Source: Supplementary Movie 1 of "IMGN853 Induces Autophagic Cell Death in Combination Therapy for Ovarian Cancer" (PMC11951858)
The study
The authors treat human ovarian cancer cells and mouse tumour models with IMGN853, which carries a microtubule-disrupting drug to cells bearing folate receptor 1 (FOLR1), and test its effects on autophagy and cell survival, alone and with other drugs.

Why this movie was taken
It is the control for a matching movie of IMGN853-treated cells. OVCAR-8 cells (human high-grade serous ovarian cancer line, FOLR1-positive) stably express LC3, an autophagosome marker, tagged with both GFP (green) and RFP (red). GFP is lost in acidic compartments and RFP is stable, so green plus red (yellow) marks LC3 before fusion with lysosomes, and red alone marks late autolysosomes. Cells received only formulation buffer for 48 h before imaging. Single merged confocal panel at 37°C, 5% CO2; the methods give 30 min between images; no clock is printed, and the paper gives differing total imaging durations. Scale bar 100 µm.

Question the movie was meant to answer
Without the drug, how do the green and red LC3 signals behave over time, and what happens to the cells?

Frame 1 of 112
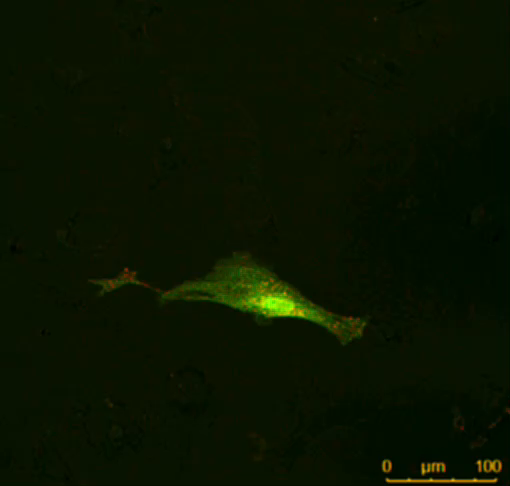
This OVCAR-8 cell carries a tandem reporter of autophagy, the recycling pathway in which a double membrane studded with lipid-linked LC3 encloses cytoplasm and then fuses with acidic lysosomes. Acid quenches GFP but largely spares RFP, so puncta carrying both report autophagosomes before fusion, puncta with RFP alone report autolysosomes, and diffuse signal is mostly LC3 not yet on membranes. Microtubules normally carry these vesicles toward lysosomes clustered near the nucleus. The drug's payload attacks microtubules, so this buffer-only movie sets the baseline for flux and survival.

After 48 h in buffer, the cell looks alive and well attached: its body spans nearly 200 µm, with a broad, thin lamella and no rounding or blebbing. GFP-LC3 fills the cytoplasm and is strongest in an oval that is probably the nucleus, where soluble LC3 is known to accumulate, though cell thickness there may add to it. Fine puncta, some with both tags and some mainly RFP, surround it, while RFP-rich puncta also gather at one end of the body and in a small, spread piece joined to the other end by a thin strand. Autolysosomes therefore appear to be forming under basal conditions, although one frame cannot measure flux. The strand may be a trailing tail or a protrusion; movement will tell. Neighbouring cells are barely visible, probably expressing little reporter.

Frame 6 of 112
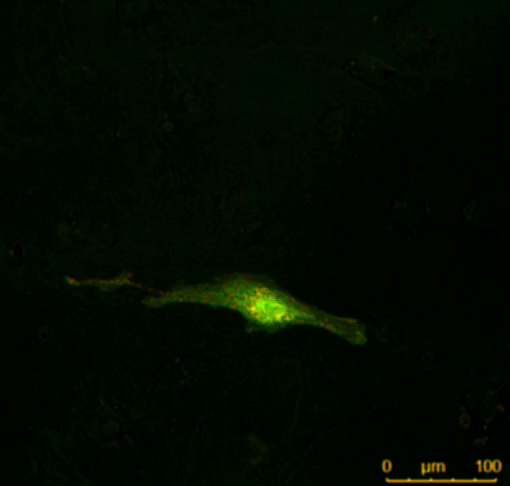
The cell is reshaping while keeping its attachments. Over about 2 h (the first image is shown twice), its broad lamella progressively draws in and the body narrows to a spindle, while the end near the strand advances by about 15 µm and the nucleus shifts slightly the same way. The small tethered piece also lengthens outward by about 20 µm, with RFP-rich puncta along it. That makes a purely passive trailing tail less likely; it is probably an active protrusion, though a semi-detached fragment could also spread this way.

LC3 puncta become denser around the nucleus, many carrying both tags, while RFP-rich puncta thin out in the fan at the opposite end. Dynein-driven transport along intact microtubules could produce this gathering, but retraction also thickens the cell centre, and diffuse GFP overlapping RFP puncta can mimic double labelling. The pattern therefore shows redistribution more securely than extra autophagosome formation. The cell shows no blebbing or rounding.

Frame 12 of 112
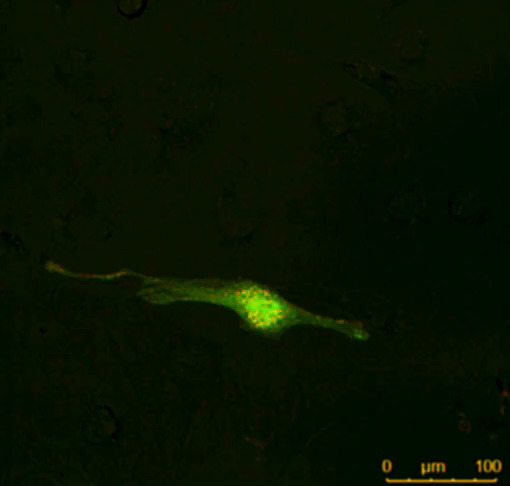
The cell keeps stretching without yet moving as a whole, and its tethered piece is barely held. Over about 3 h, the outer tip of that piece advances steadily by roughly 20 µm and swells slightly, while the piece behind it thins. The strand to the body loses most of its signal in the first hour, almost to background, then reappears as a fine thread. An active protrusion, probably driven by actin at the tip, fits the advance, but so does a fragment that is pulling free; the fading strand leaves both open. The opposite process narrows but its end holds its place, and the nucleus shifts only a few micrometres, so adhesions there have probably not released enough for the body to follow.

LC3 puncta now crowd around and over the nucleus, many with both tags, as the surrounding cytoplasm contracts into a compact mound. RFP-rich puncta remain along both processes, so probable autolysosomes are not confined to the centre. The mixture persists without a clear shift to RFP alone, which fits ongoing basal autophagy but does not measure its rate. The cell remains attached, with no sign of death.

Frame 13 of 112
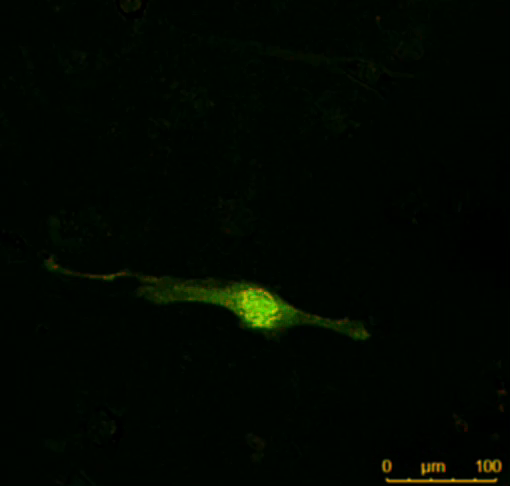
The cell mostly holds still over this half hour. Both ends keep their places, the thin process stays joined to the body, and the nucleus moves no more than a few micrometres, so the adhesions at each end probably still balance the pull between them.

The LC3 vesicles remain crowded at the nucleus, but individual puncta do not match from one frame to the next. Many double-labelled ones now form short arcs along the nuclear edge and over it. Vesicles are known to travel many micrometres along microtubules within minutes, so reshuffling is expected at this interval, although a small focus change could also expose a different layer. Background signal drops across the whole field at the same time, so the slightly less RFP-rich look of the puncta should not be read as reduced acidification or flux. RFP-rich puncta persist in both processes, consistent with continuing basal autophagy, and the cell shows no sign of injury.

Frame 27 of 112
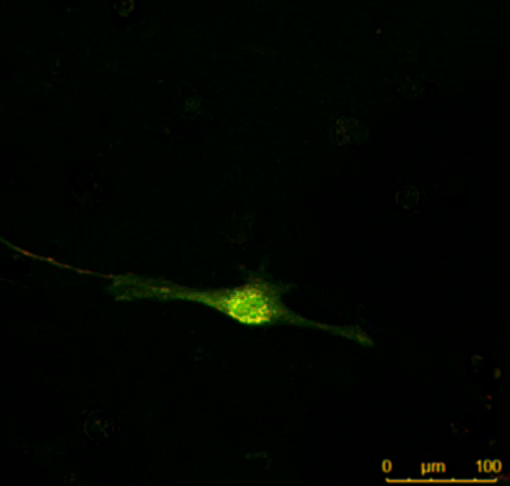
The thin process loses its visible link to the cell, and the body then extends up to it while the rear stays anchored. For about the first 2 h the joining strand fades nearly to background, leaving a gap of about 9 µm. The broad front of the body, which advances about 25 µm over the interval, closes this gap within another hour or so and then abuts the process. Meanwhile the inner end of the process barely moves, but after holding still for about an hour its tip advances roughly 40 µm in 2.5–3 h and leaves the field. Such outward growth without a clear link suggests a motile fragment, although a thread too thin to see could still connect it. The nucleus moves only about 10 µm toward the front and the opposite end holds, so the body has only begun to follow. In the last hour or two, the cell also spread a faint, spiky lamella beside the nucleus, perhaps a competing front.

Double-labelled LC3 puncta still crowd the nucleus, now mainly around its rim, with smoother GFP-LC3 inside, which supports a nuclear pool. RFP-rich puncta are strung along the thin process, probably autolysosomes on its microtubules, though their direction of travel is unresolved. The mixture of puncta persists with no steady shift toward either type, and the cell remains attached and motile.

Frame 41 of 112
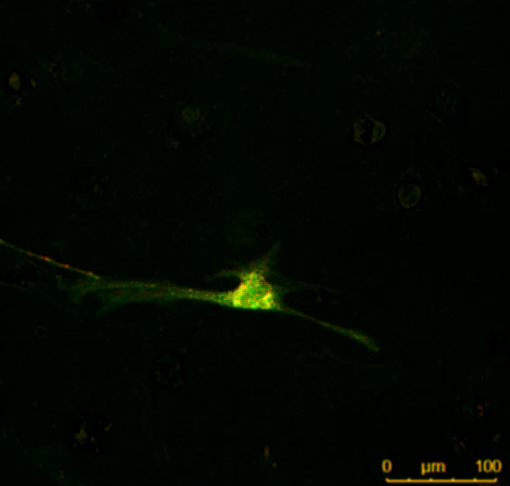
The cell is now pulled three ways, so it lengthens and spreads without travelling. Over about 7 h, its broad front crept roughly 40 µm further, thinning into a faint sheet that now extends past the inner end of the thin process. The far end still holds and even lengthens slightly. The spiky lamella beside the nucleus has lasted and grown into a firm third arm with concave edges, a shape expected when contractile actomyosin pulls between adhesion sites. The nucleus moved mainly toward this arm, so my earlier reading that the body was starting to follow the main front does not hold.

Double-labelled LC3 puncta still crowd the nucleus, and more now reach into the base of the new arm, probably because the perinuclear cytoplasm is being drawn there. RFP-rich puncta persist along the thin process. With both classes still present and no sustained swing between them, basal autophagy probably continues, and the cell remains spread and active.

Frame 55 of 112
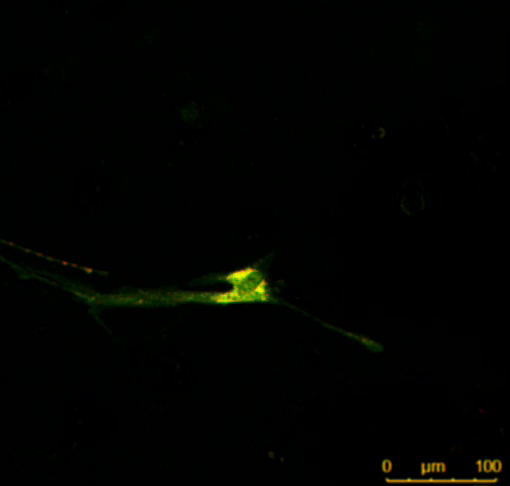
The cell has put its protrusive effort into the main front while its rear stays anchored. Over about 7 h the front advances at least 60 µm, leaves the field, and then narrows from a sheet into a straight trunk with a small side branch, probably as actomyosin draws membrane in between adhesions. The third arm keeps its tip and lengthens a spike in the same direction.

The thin process now shows a free inner end running beside the trunk. Within about the first hour this end reaches some 25 µm toward the nucleus, and later slides roughly 15–20 µm back. This strengthens the earlier hint that it is a separate, motile fragment, unless a link is too faint to see.

Double-labelled LC3 gathers into dense patches beside the nucleus, notably at the bases of the third arm and main front, leaving the nucleus a smoother oval. This probably reflects vesicles packed in thick cytoplasm; it need not mean more autophagosomes. RFP-rich puncta persist in the trunk and thin process, and the cell remains attached.

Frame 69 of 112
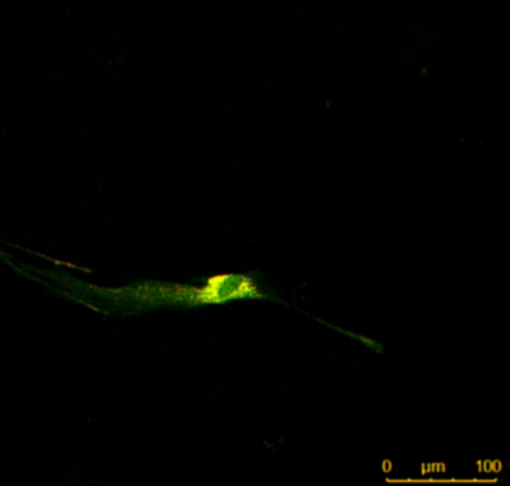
The cell has settled its three-way pull in favour of the main front, and its nucleus now follows. Over about 7 h the trunk swells from roughly 13 to nearly 30 µm wide, a side branch folds back against it, and the third arm shrinks to a faint remnant. The nucleus holds for the first 3 h or so, then shifts about 20 µm toward the trunk. Losing the competing arm's adhesions probably let actomyosin pull the cell body forward, while the rear tip stays anchored and its tether lengthens.

The thin process keeps its free inner end, which withdraws about 20 µm from the body by about 5 h and then recovers part of that, further supporting a separate fragment.

Double-labelled LC3 still caps the nucleus, with its densest patches on the side facing the trunk, and mixed and RFP-rich puncta scatter through the widened trunk. From about 3 h the perinuclear signal becomes slightly more GFP-rich, with RFP per GFP falling by roughly a tenth, and it stays so after a temporary rise in background has passed. GFP gains a little while RFP holds, which fits newly made reporter, slower acidification or a change in depth; the small shift cannot separate these. Both LC3 classes persist, and the cell remains attached and motile.

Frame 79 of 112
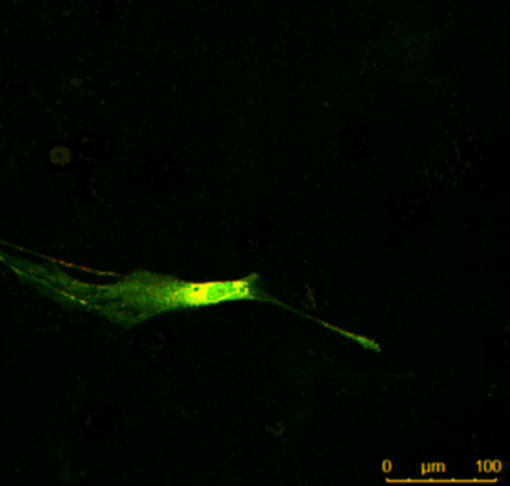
The cell is gaining GFP-LC3 overall as its body keeps following the main front. Over about 5 h its total GFP signal nearly doubles and RFP rises by about two thirds, mostly in the last 3 h; the field background changes too little to explain this, and the thin process beside the cell brightens far less. Trunk, rear foot and perinuclear zone all brighten, so the cell probably holds more reporter, by synthesis or slower turnover. The perinuclear mix also becomes more GFP-rich, as expected if much of the added LC3 is outside acidic compartments.

The nucleus and its cap of LC3 slide roughly 10 µm toward the trunk, and the nucleus becomes longer and flatter along the cell axis. The trunk fans out from about 30 to nearly 50 µm wide. The rear tip barely moves, so the nucleus is probably being drawn out by actomyosin tension between front adhesions and that anchor.

The thin process reverses its earlier withdrawal: its inner end reaches nearly 30 µm back, mostly in the first 2–3 h, and now abuts the trunk. Contact does not show rejoining, but active extension suggests it still has a working cytoskeleton. RFP-rich puncta persist in it, while those in the trunk are harder to see against the rising diffuse GFP. Small LC3-free round spaces appear beside the nucleus, possibly vacuoles or lipid droplets. The cell remains attached.

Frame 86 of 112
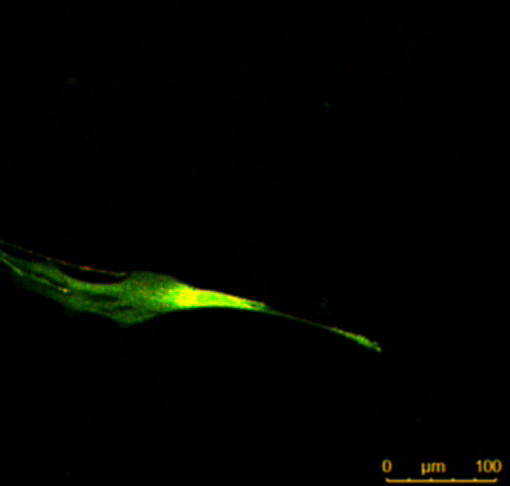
The cell has just let go of its last side anchor, the remnant of the third arm, and its rear has collapsed into a taper. For about 3 h that corner held the cytoplasm behind the nucleus square while the nucleus crept toward the trunk. Within the final half hour the corner swung about 25 µm onto the line of the tether, which straightened. Such an abrupt recoil suggests adhesions failing under actomyosin tension, not gradual protrusion or withdrawal. The rear tip still holds, so the load probably now runs between it and the front.

The nucleus has moved roughly 10 µm forward in all, with double-labelled LC3 densest ahead of it and drawn into the new taper. The cell's total signal in both tags rises by another fifth or more, continuing its gain of reporter. The trunk gains lengthwise LC3-poor slits, perhaps thinned or folded cytoplasm. A round LC3-free space still sits just ahead of the nucleus, fainter than before, and another is carried into the taper with the corner, so such spaces last for hours and are probably vacuoles or similar bodies.

The thin process stays against the trunk with its RFP-rich puncta. With both LC3 classes persisting and no blebbing or general detachment, this looks like rear remodelling in a living, motile cell.

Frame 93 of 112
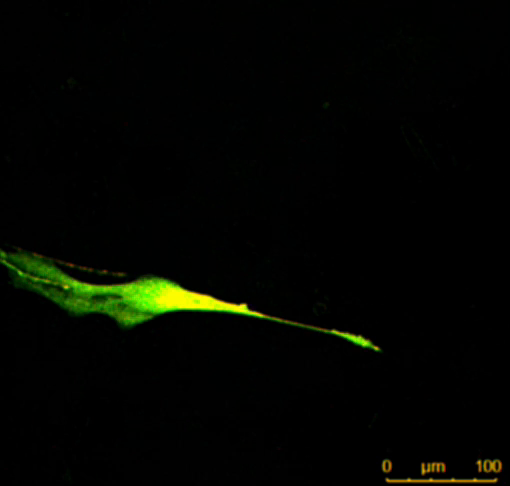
The cell keeps accumulating LC3 reporter while its body moves toward the main front and the rear adhesion refuses to let go. Over about 3.5 h its total GFP rises by about 40% and its RFP by about 60%. Trunk, tether and rear foot all brighten, whereas the detached thin process next to them stays almost constant, so thicker cytoplasm at the centre or a change in illumination cannot be the main cause. More reporter made, or less LC3 cleared, could do this. Signal in the perinuclear zone is now so intense that nucleus and puncta merge, and clipping hides vesicle number and acidification, so autophagosome build-up is neither shown nor excluded.

The front edge of the LC3-dense perinuclear zone and the back of the taper each advance nearly 20 µm, mostly after the first hour, although part of the former is the zone brightening outward. The rear tip holds, so the tether straightens and lengthens. This supports the idea that actomyosin load now runs between rear and front. A small knob appears where taper meets tether, probably cytoplasm or membrane bunching as the rear contracts. The trunk's LC3-poor slits shrink, probably as cytoplasm refills it.

RFP-rich puncta persist in the thin process, whose inner end stays put beside the trunk. The cell remains attached and motile, without general rounding or fragmentation of its body.

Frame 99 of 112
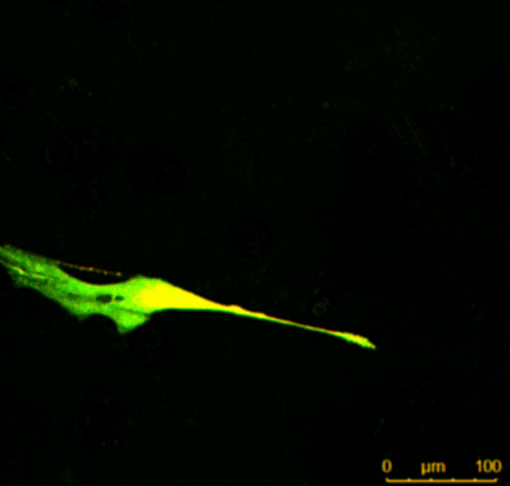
The cell keeps brightening in both tags and its rear still holds. Over about 3 h total GFP rises by at least a quarter and RFP by about a third, even in the tether and rear foot, while the detached thin process brightens only slightly. The cell itself is therefore probably gaining LC3 reporter. In the tether, where the signal is not clipped, RFP gains somewhat faster than GFP; this could mean more acidified LC3, or RFP catching up in newly made reporter, and flux cannot be inferred from it.

The rear tip held for about the first 1.5 h, then drew in by roughly 5 µm as its foot became more compact. Shifts of a few micrometres either way have been common there, so this is not yet a clear release. The taper's knob moved about 10 µm forward and flattened, and the broad shoulder of the body advanced a similar distance, probably hauled by actomyosin. A side lobe beside the body sharpened between deepening concave edges, so a small adhesion there probably still resists.

The trunk's LC3-poor slit resolved into two rounded spaces that kept their place as the body approached. That suggests thin spots or gaps in the cytoplasm more than carried vacuoles, and the trunk has not fully refilled as I proposed. RFP-rich puncta still bead the thin process. The cell remains attached and motile.

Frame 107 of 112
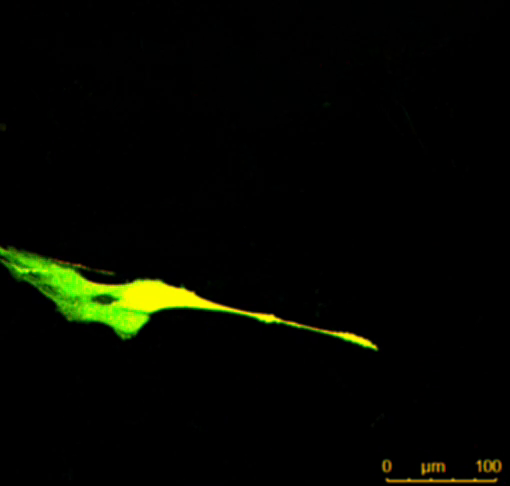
The cell has stalled, spreading at its sides instead of hauling its rear in. Over about 4 h the rear tip stays within a few micrometres of its place, drifting slightly outward and back. The side lobe broadens from a point into a blunt lamella and the trunk edges fill out, mainly in the last hour or so. Renewed actin protrusion probably drives this, so the lobe is more than a resisting adhesion. A swelling on the tether shifts roughly 10 µm rearward, perhaps a packet of cytoplasm or vesicles.

The zone of saturated double-labelled LC3 enlarges both ways while the body's outline barely moves, and the smaller LC3-poor space disappears at its edge. Total GFP and RFP in the cell rise by at least a fifth, while the detached thin process beside it gains little. More LC3 reporter, retained or newly made, is therefore likelier than focus or thickness alone, but clipped signal cannot reveal vesicle number or flux.

The thin process's inner end withdraws about 5–10 µm, with RFP-rich puncta still along it. The cell remains attached and shows no general rounding or fragmentation.

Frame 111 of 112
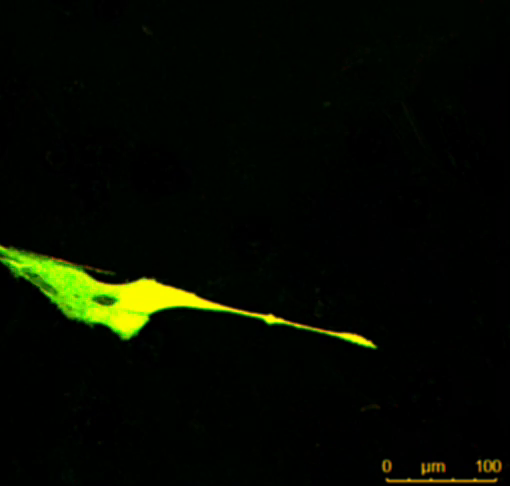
The cell stays stalled between its anchors and continues to gain signal toward its front. Over about 2 h the rear tip, side lobe and LC3-poor space barely move. The tether's swelling rounds up almost in place, which gives no further support to my idea of a packet travelling rearward.

The side lobe keeps its outline but its RFP signal rises by about 70%, until double-labelled signal nearly saturates it. The neighbouring trunk gains about half as much again, while the rear foot and the detached thin process hardly change. This begins before background rises in the final frame, so cytoplasm, LC3 vesicles or newly made reporter are probably filling the lobe and trunk, although a focus change tilted along the cell remains possible. A persistent LC3-poor crease still separates the lobe from the body. Saturation prevents any reading of autophagosome number or flux.

RFP-rich puncta persist in the thin process. After a nominal 54 h or so of imaging, this one buffer-treated cell has so far remained attached without visible death. It still shows both LC3 classes, but clipped signal now hides any shift between them in the body.

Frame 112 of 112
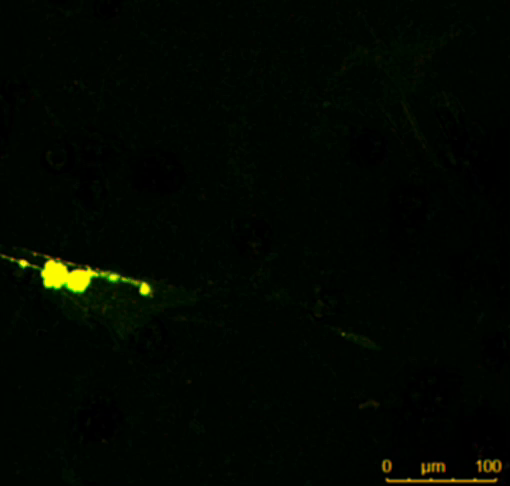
The cell has abruptly collapsed, in what looks more like death than migration. Within one nominal 30 min interval, it loses its broad body and tether, and its LC3 concentrates in two touching masses, each over 20 µm wide, tens of micrometres toward the main front. One mass is knobbly, and beaded strands run out on both sides. Forceful contraction and blebbing are known in apoptosis, when caspase-cleaved ROCK1 drives actomyosin (PMC8087448), and beaded protrusions are known in dying monocytes (PMC4490561), so apoptosis is probable. Mitotic rounding also leaves retraction fibres, but the uneven lobes and beads fit it less well. No nuclear or death marker settles this.

Faint LC3 footprints keep the outlines of the side lobe and rear foot, so adhesions there probably held while thin remnants tore free.

Compaction saturates both tags, preventing any reading of flux; RFP-rich puncta persist along the strands. Without drug, basal death or accumulated light damage could be responsible.

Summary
LC3 marks autophagosomes. After they fuse with lysosomes, acid quenches GFP while RFP persists, so RFP-only puncta report autolysosomes. One buffer-treated OVCAR-8 cell is followed for a nominal 55 h (the first image appears twice). It begins spread, with fine puncta of both classes. By about 6 h its lamella draws in, LC3 puncta crowd the nucleus, and a thin process at its front loses its visible link. A third arm grows between about 13 and 20 h, and the main front leaves the field by 27 h. By 34 h that arm shrinks and the nucleus follows the front. From about 36 h the whole cell brightens in both tags, reaching at least five times its 34 h signal by the end, while the detached thin process changes little. The last side anchor fails abruptly near 42 h, probably under actomyosin tension, while the rear tip holds, and the cell stalls from about 49 to 54.5 h. In the final interval it collapses into two bright, touching masses with beaded strands. Death is probable, but an unusually rapid division remains possible.

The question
The movie answers partly. Without drug, double-labelled and RFP-rich LC3 puncta coexist (frames 1, 27 and 69), consistent with basal autophagy, and the cell never turns to RFP alone. The balance is not constant: RFP per GFP falls by about a third between roughly 29 and 42 h, as GFP rises first, then climbs back as RFP follows, most reliably seen in the unclipped tether. Most of the change is in total reporter, which grows across the cell until the body saturates (frames 93–111), so late puncta number and acidification cannot be read and flux is not measured. The cell stays attached and active for about 54 h, then collapses in frame 112. In the matching IMGN853 movie, the main cell instead keeps an RFP-dominated perinuclear ring for many frames before shrinking to a compact double-labelled mass; the two movies' displays may not be scaled alike. One cell and one final frame cannot establish the control survival rate, or separate basal death, light damage and division.

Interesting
The thin process fades from its link at about 6–8 h and shows a free inner end from about 20 h, yet extends, withdraws and keeps RFP-rich puncta to the end. It does not share the late brightening of the cell beside it, as expected of a separate fragment without a nucleus. In other cells the nucleus appears dispensable for migration on flat surfaces (PMC7500557). Confidence is moderate to high. A membrane dye, a DNA stain and photobleaching across the gap would test this.

The cell brightens in both tags for nearly 20 h before collapse. Because tether, foot and trunk all brighten while the neighbouring fragment and background barely change, illumination, focus or compaction alone do not explain it. More reporter made or less LC3 cleared are the likely causes, and the movie cannot choose between them. Confidence that the rise is real is high; that it leads to the collapse, low. Unsaturated z-stacks, a volume marker, a cycloheximide chase and bafilomycin would separate these.

The rear stays anchored for most of the movie, and the side lobe and rear foot leave faint outlines after the collapse. Strong adhesions may retain membrane as the body tears away. Confidence is moderate for the anchoring and low for the remnants, since a single frame shows them. Paxillin imaging and myosin inhibition would test the adhesions; faster imaging with histone and caspase reporters would separate death from division.

